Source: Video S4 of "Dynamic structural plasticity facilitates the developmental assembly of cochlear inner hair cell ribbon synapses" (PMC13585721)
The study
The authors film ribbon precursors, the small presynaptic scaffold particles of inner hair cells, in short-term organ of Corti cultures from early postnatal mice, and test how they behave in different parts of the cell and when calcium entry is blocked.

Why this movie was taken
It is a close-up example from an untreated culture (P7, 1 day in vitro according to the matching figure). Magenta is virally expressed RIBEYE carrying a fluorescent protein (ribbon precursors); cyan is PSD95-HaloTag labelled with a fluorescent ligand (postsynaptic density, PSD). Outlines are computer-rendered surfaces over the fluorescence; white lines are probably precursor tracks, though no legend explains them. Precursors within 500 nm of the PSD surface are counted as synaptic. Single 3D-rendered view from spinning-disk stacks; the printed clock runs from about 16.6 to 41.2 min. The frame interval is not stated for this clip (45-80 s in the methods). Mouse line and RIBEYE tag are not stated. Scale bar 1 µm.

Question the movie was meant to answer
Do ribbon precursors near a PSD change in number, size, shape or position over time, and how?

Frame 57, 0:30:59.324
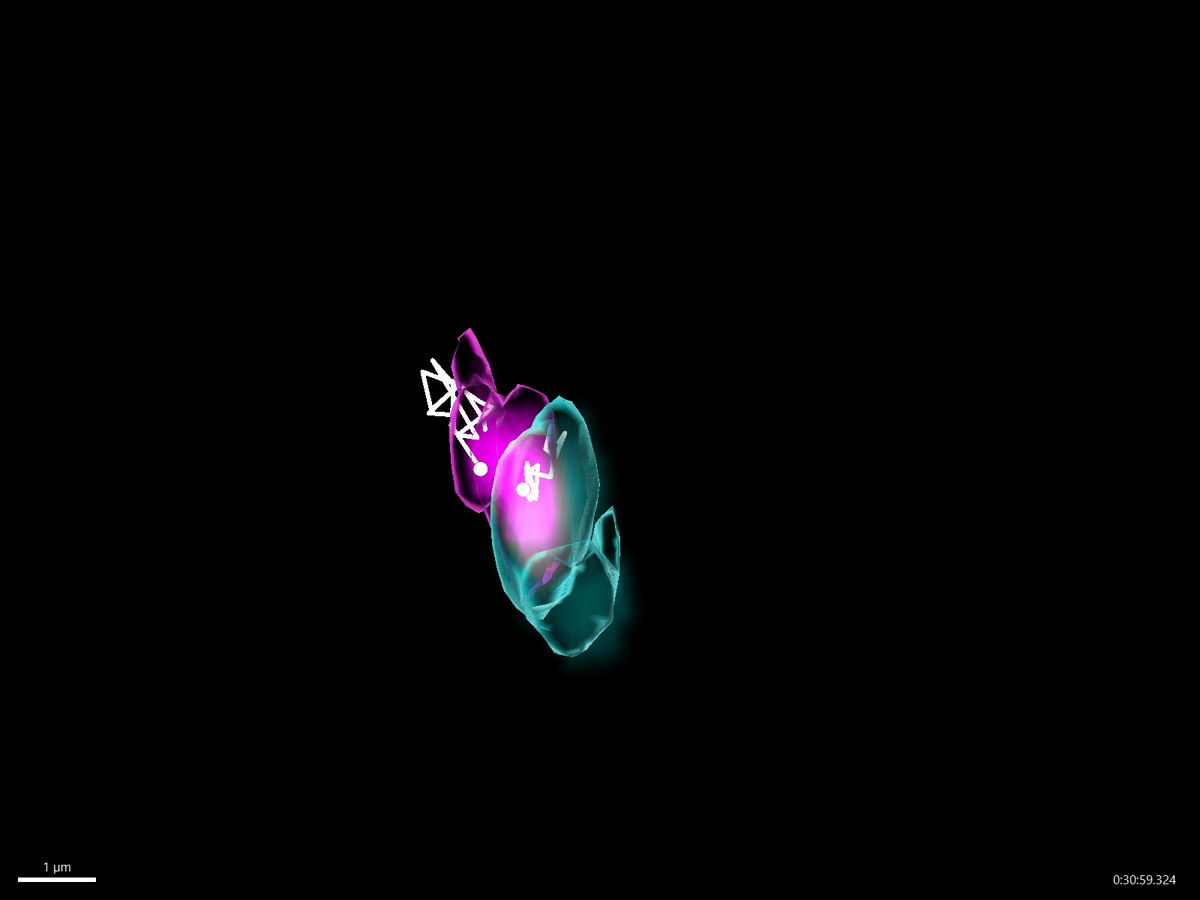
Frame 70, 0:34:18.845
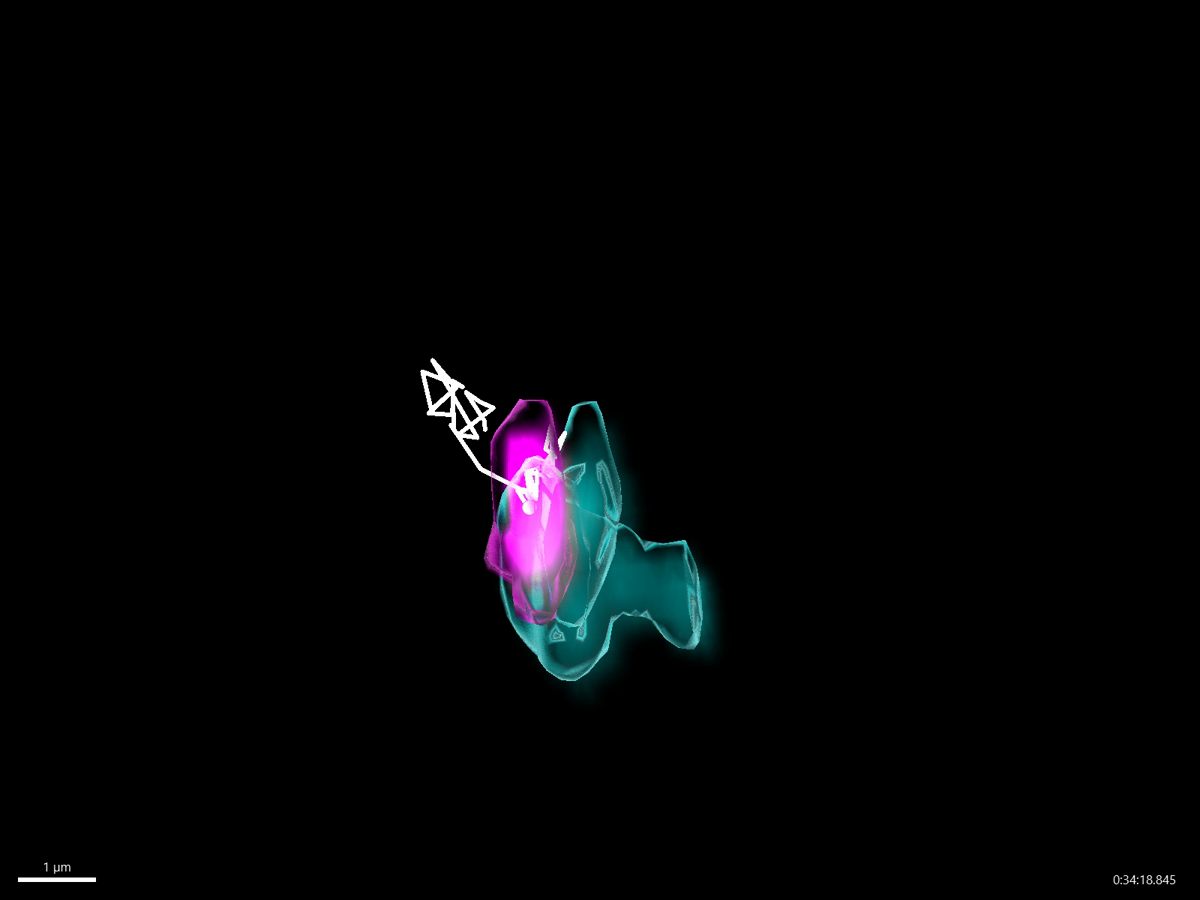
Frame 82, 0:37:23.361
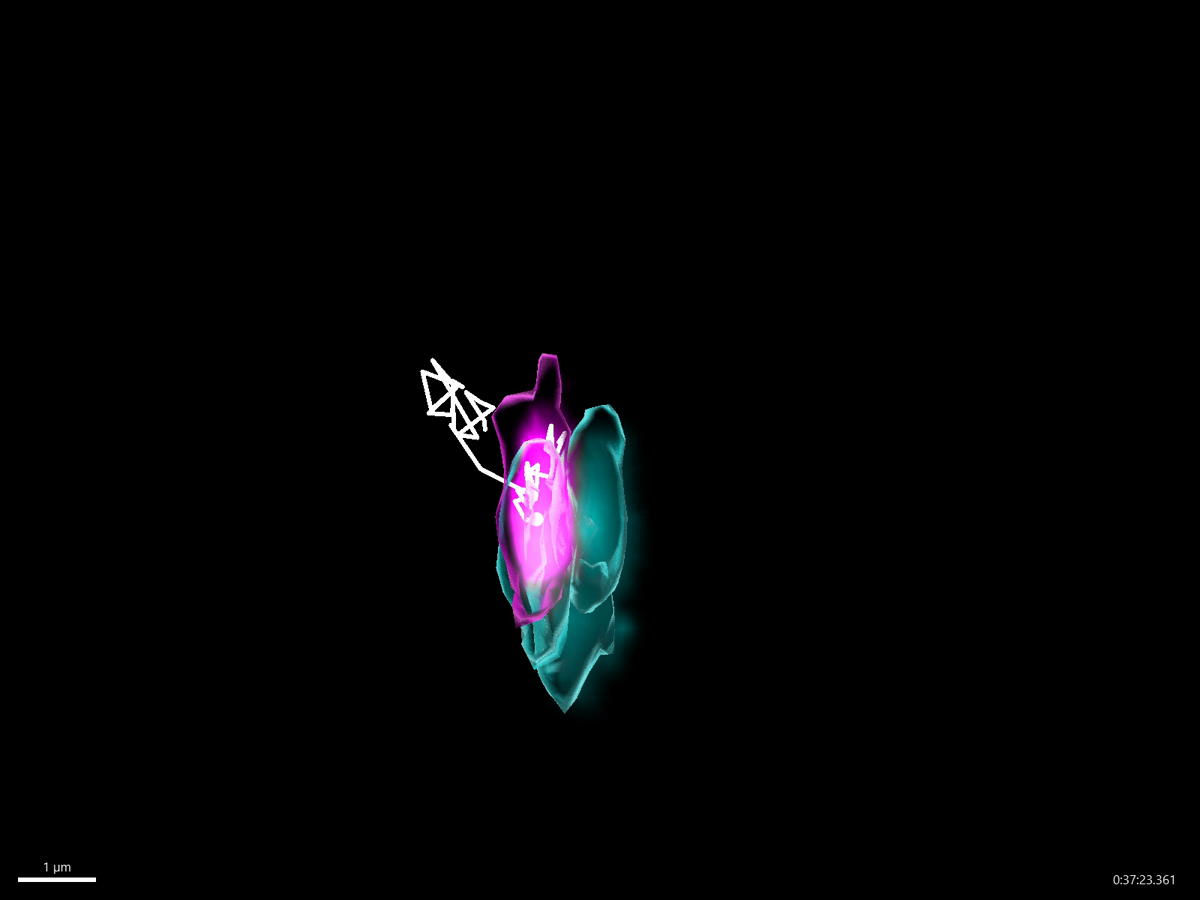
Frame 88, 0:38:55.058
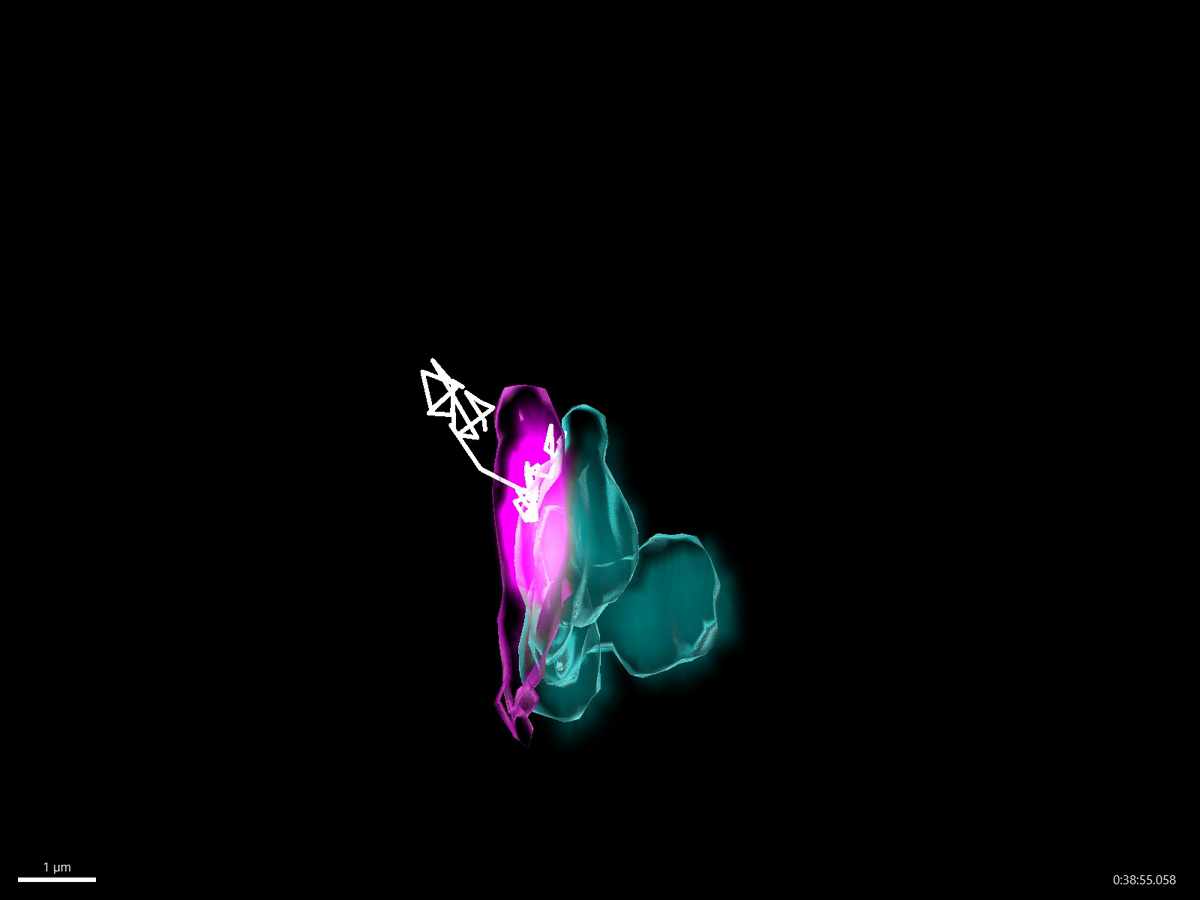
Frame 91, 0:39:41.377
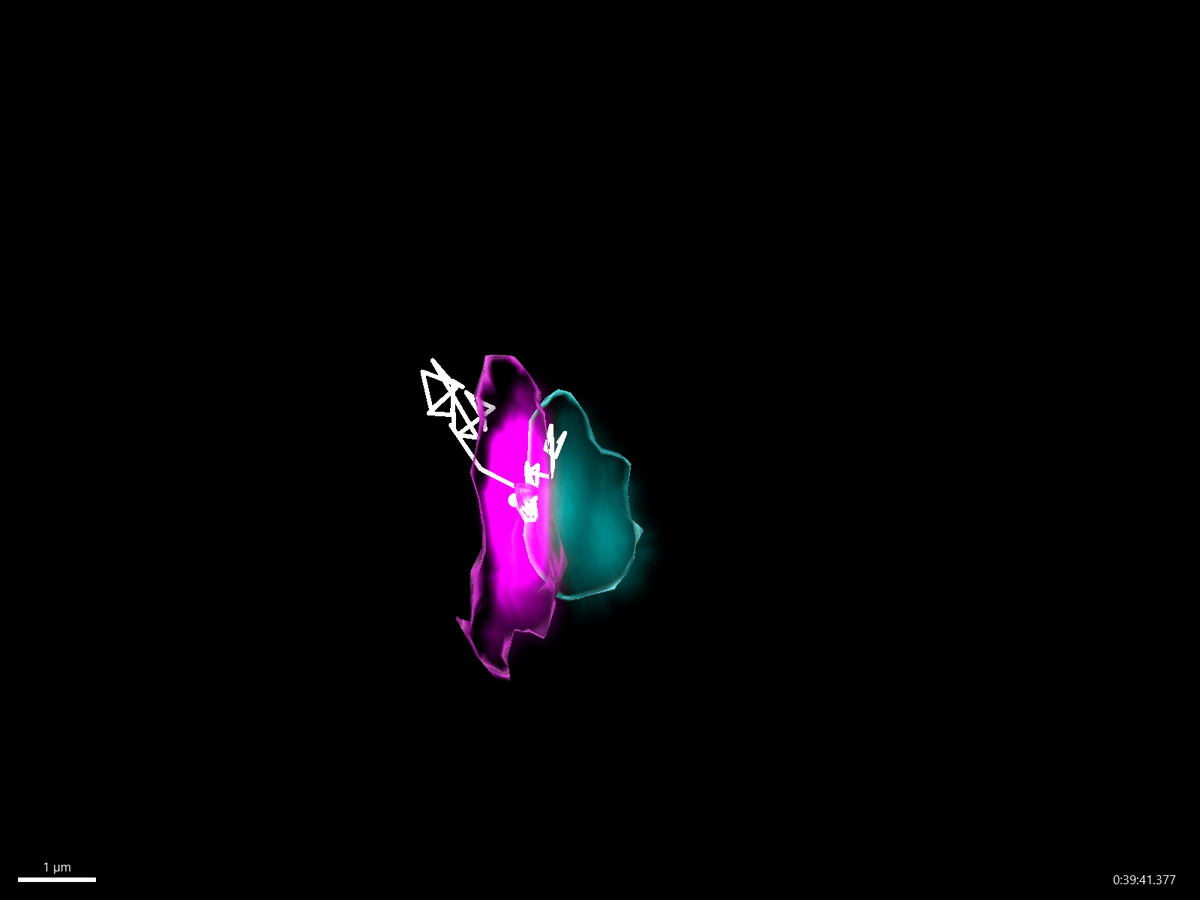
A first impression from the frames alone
Two ribbon precursors become one lasting RIBEYE body at the PSD. Frames show the outer precursor reach the PSD-associated one by frame 57. By frame 61 the two tracks join and one bright RIBEYE body remains to the end, more than nine minutes on the clock, whereas earlier contacts were parted by the next stack. The union forms where the partner already sat, so the synaptic precursor appears to act as the stationary acceptor. Established: immature inner hair cells carry several precursors per contact and later usually one ribbon, and RIBEYE self-associates. Inference: this is live consolidation at the synapse, by fusion or unresolved tight docking.

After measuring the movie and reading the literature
Two hearing-synapse ribbon particles merge, as paper reports
In a young inner hair cell, a wandering particle of synaptic ribbon material joins a calmer one sitting opposite a nerve contact and the two stay together as one body for the last ten minutes or so, which is what the authors made this film to show; true fusion cannot be told from very close docking.

What could not be tested comes first. Whether the two particles truly mix their material cannot be decided here: there is no photoconversion, no raw stack and no second view. When I moved the real outer particle onto the inner one in six earlier images, a pair up to about 0.3 µm apart gave the same narrow profile as the observed body. Brightness does not settle it either: the merged body is saturated and brighter (31.1) than its parents predict (20.2-21.7), and two earlier contacts were brighter still.

What is seen is one union of one pair. Immature inner hair cells build ribbons from many small RIBEYE particles. S4's 99 frames hold 33 images about 47 s apart. I measured the same event in S5, which lacks the surfaces. Before it, 17 of 17 images show two lateral peaks. After it, 14 of 14 show one: the first is still a bridge, and the next 13, over more than nine minutes, are compact, although the last is wider. Three earlier contacts (frames 9-12, 18, 41) kept two or more peaks and came apart; one lasted two images, so the reader's 'parted by the next stack' is wrong for that one.

The particle at the density was calmer (median step 0.18 µm against 0.41 µm), and the merged body lies at its place (x 515 against 517; outer 427). For this one event, a mobile donor joined a calmer resident. It was not immobile, and no cause was tested.

In the other movies, S10 shows one independent lasting join: one main body in 22 of 22 late frames, with a small fragment in one of them. S7 has a single body throughout, S9 shows fission, and in S12 a ribbon arrives and, by the authors' account, does not fuse.

The paper already reports this. The supplement calls the clip 'Example of ribbon precursor fusion'. The Fig. 3 caption assigns it to panels G and G', with volumes plotted; the figure could not be opened. The text counts fusions and fissions, reports confinement at the active zone, and describes fusion of exchanged material with resident ribbons. The group's 2024 preprint had reported such fusions and voiced the same doubt about tethering. Zebrafish work uses a persistence rule that this event meets.

The union is real as an association, its reading as fusion is plausible but unproven, and it is not new. The remainder, three failed contacts before a lasting one, rests on a single pair in one projected view.

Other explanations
1) Stable docking, two cores up to about 0.3 µm apart (25%). For: synthetic docking gives one peak and 49-71 px, observed 63-72; the same group's 2024 preprint says fusions may be reversible tethering via shared vesicles. Against: nothing decisive here.
2) Overlap along the line of sight without association (8%). For: single view. Against: 13 of 13 compact images after a partner that had moved about 0.4 µm per step.
3) The outer body left or faded while the inner one brightened (5%). For: brightness fluctuates strongly; S7 display signal rose from about 35 to about 60 without fusion, over some 40 min. Against: bridge and approach at frame 57; inner signal 14.0 to 31.3 in one step.
4) Rendering, tracking or repeated-frame artefact (2%). Against: plain in unrendered S5. Joined tracks alone prove nothing, since spots were edited by hand.

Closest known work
Nearest: PMC13585721 (opened; source): same event, same reading. Left over: failed contacts before the lasting one, not mentioned in the passages I read.
PMC11042220 (passages opened; Voorn 2024, mouse inner hair cells): live precursor fusions (6.4 per hour in vehicle) and fissions; fusion versus reversible tethering left open. Differs: microtubule and transport focus.
PMC12286606 (passages opened; zebrafish): live fusions near the cell base too; fusion means unresolvable and together for the rest of the movie or at least 5 min, a rule this event meets; area larger afterwards. Differs: species, microtubule rather than PSD label.
PMC5547071 (passages opened; zebrafish FRAP): small mobile puncta rarely seem to merge with larger, presumably synaptic ribbons. Differs: no event measured.

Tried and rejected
Additivity of intensity: tried and dropped; the rendering is saturated, totals before fluctuate 20.2-41.3, and the clipped prediction (20.2-21.7) does not match 31.1. Lateral width as proof of fusion: dropped, since synthetic docking up to about 0.3 µm matches it. Axial substructure: dropped, single bodies show extra peaks too. S4 intensities: dropped because outlines and tracks add signal. S9 as positive control for two bodies: noisy but works in most late images. Fig. 3G' values: file not available.

